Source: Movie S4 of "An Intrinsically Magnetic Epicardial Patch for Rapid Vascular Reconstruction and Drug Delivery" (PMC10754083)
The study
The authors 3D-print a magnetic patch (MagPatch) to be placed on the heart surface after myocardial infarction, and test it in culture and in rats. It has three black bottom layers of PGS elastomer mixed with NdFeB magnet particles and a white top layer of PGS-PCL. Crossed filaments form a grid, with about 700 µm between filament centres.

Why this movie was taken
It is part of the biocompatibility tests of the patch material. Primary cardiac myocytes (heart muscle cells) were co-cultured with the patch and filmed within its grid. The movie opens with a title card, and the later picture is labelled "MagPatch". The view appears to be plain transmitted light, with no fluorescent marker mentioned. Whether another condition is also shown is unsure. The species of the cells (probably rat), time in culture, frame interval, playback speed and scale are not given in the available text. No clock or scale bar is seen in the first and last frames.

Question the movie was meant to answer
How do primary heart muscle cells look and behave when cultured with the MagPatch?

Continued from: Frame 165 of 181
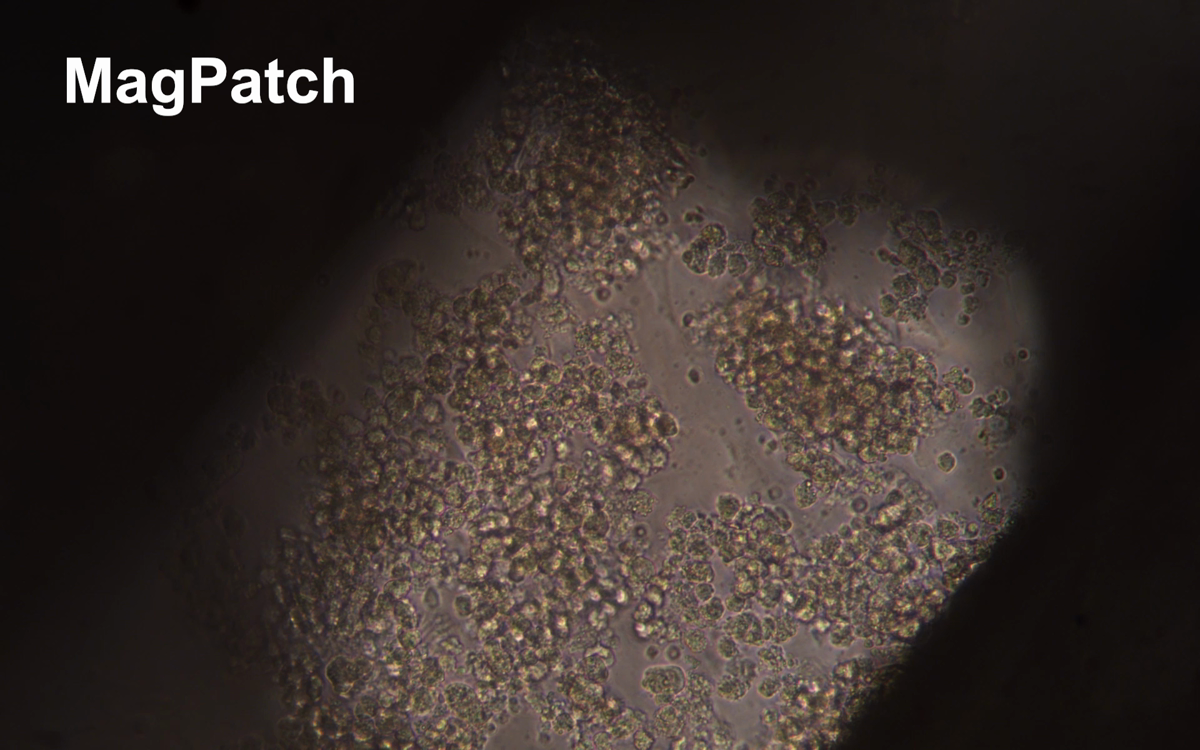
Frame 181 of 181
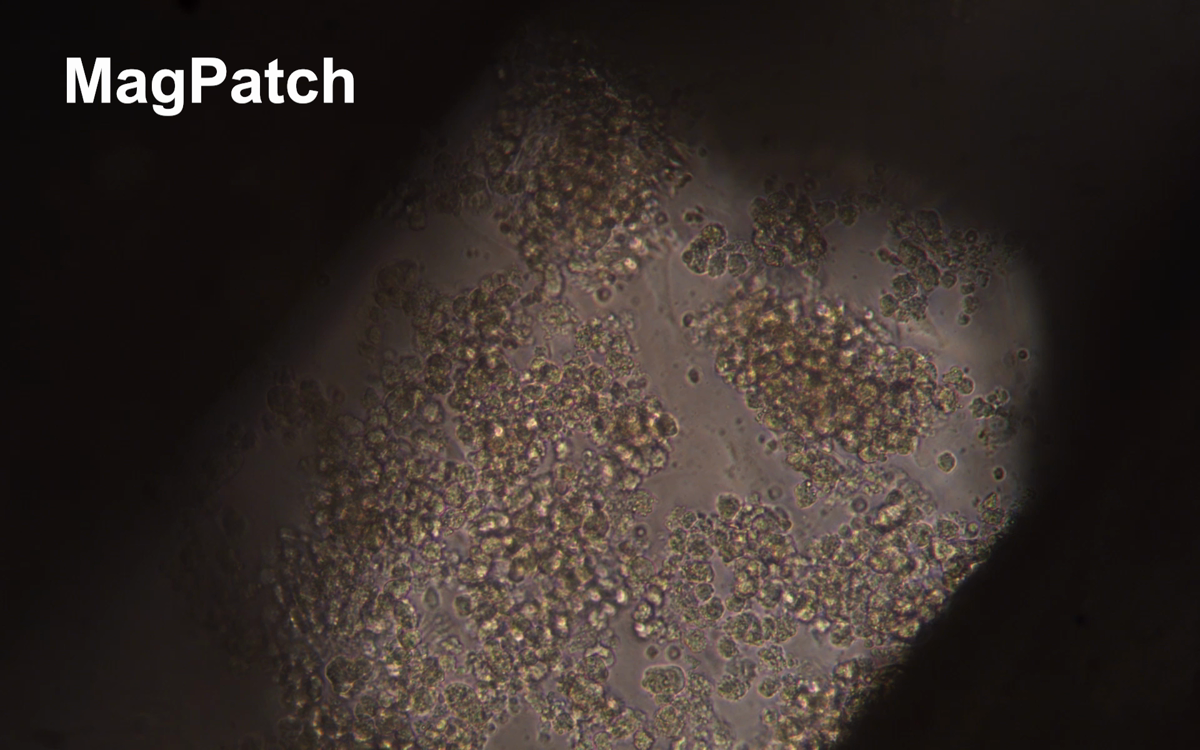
The narrow-corner myocyte island ends the movie in its seventh contraction. It rests until frame 174, shifts into the familiar twisted arrangement at frame 175 and is still there at frame 181. The middle mass starts to move at frame 179, again just behind it. The rounded cluster beside the corner, the single bodies in the gap and the island opposite stay in place, which excludes stage drift or a general focus change.

The cells against the filament edge contract a second time at frame 167, about 21 frames after frame 146, and partly relax at frame 175. Their spacing resembles the corner island's, but with only two clear beats a stable link cannot be separated from an independent rhythm of similar speed.

The corner onsets are 17–25 frames apart, averaging about 22; because each captured picture is held for several frames, that spread may be mostly sampling. Regular beating requires repeated excitation, calcium cycling and sarcomere shortening, so it argues against severe acute toxicity in these cells. Most cells remain rounded. Without a patch-free control or viability marker, the limited spreading cannot be assigned to the patch or to isolation.

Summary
Cardiomyocytes shorten when an action potential admits calcium, ryanodine receptors release more, and myosin pulls on actin; calcium removal lets them relax. After the title card (frame 1), dense, layered islands of mostly rounded, granular cells occupy an opening of the magnetic grid (frame 31).

The island in the narrow corner beats rhythmically. It contracts at about frames 45, 66, 91, 108, 133, 154 and 175, twisting by roughly a tenth of a cell width, and relaxes fully between beats; the seventh is unfinished at frame 181. The mean interval is about 22 frames. The larger middle mass beats more weakly and always follows, by 3–7 frames (about frames 49, 70, 94, 115, 136, 160 and 179).

Cells against a filament edge beyond the gap move slightly at frame 119, then contract at frames 146 and 167. The island across the gap twists faintly once (frames 125–136). Neighbouring clusters and substrate stay fixed, so drift is excluded. No cell visibly spreads, detaches or bursts. Without a frame interval, no rate per minute can be given.

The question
Beside the patch, the cells stay in dense islands, mostly rounded with little spreading, and several groups contract spontaneously (compare frames 44 and 45, or 153 and 155). These myocytes probably kept excitable membranes, calcium handling, ATP supply and working sarcomeres, which argues against severe acute toxicity. The repeated order of corner island then middle mass suggests coupling between groups, by excitation or by pull.

The movie does not show that most cells are alive or beating. It has no patch-free control, viability marker or known culture time, so it cannot tell whether rounding, or the stillness of some groups, comes from isolation, crowding or the patch. Subtle or slow toxicity remains untested.

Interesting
1. The middle mass follows the corner island in all seven cycles, by about a fifth of the cycle. I am confident of the order; the exact lag is blurred because each picture is held for several frames. Poor gap-junction coupling, fibroblasts in the path (one fibroblast slowed propagation more than tenfold in a culture model, PMC3123623) or mechanical triggering (PMC8313529) could explain it. Fast calcium imaging, a gap-junction blocker and cutting the cells between the groups would separate these.

2. The filament-edge group beats out of step with the corner, and the island across the gap moves only once (frames 125, 146 and 167). They may have their own pacemaker cells or incomplete coupling. Electrical pacing and connexin-43 staining would test this.

3. Most cells stay rounded and layered across the opening, not only beside filaments (frame 92), yet groups of such cells beat. Crowding, recent isolation or poor health could explain the shape. Seeding at lower density with and without patch, with live/dead and α-actinin staining, would test it, comparing cells by distance from the filaments.

4. Thin lines and a spindle-shaped body occupy gaps between islands (frames 79 and 92). They may be fibroblasts or flattened myocytes, but matrix strands or dish marks are possible; my confidence is low. Vimentin, troponin and collagen staining would identify them.

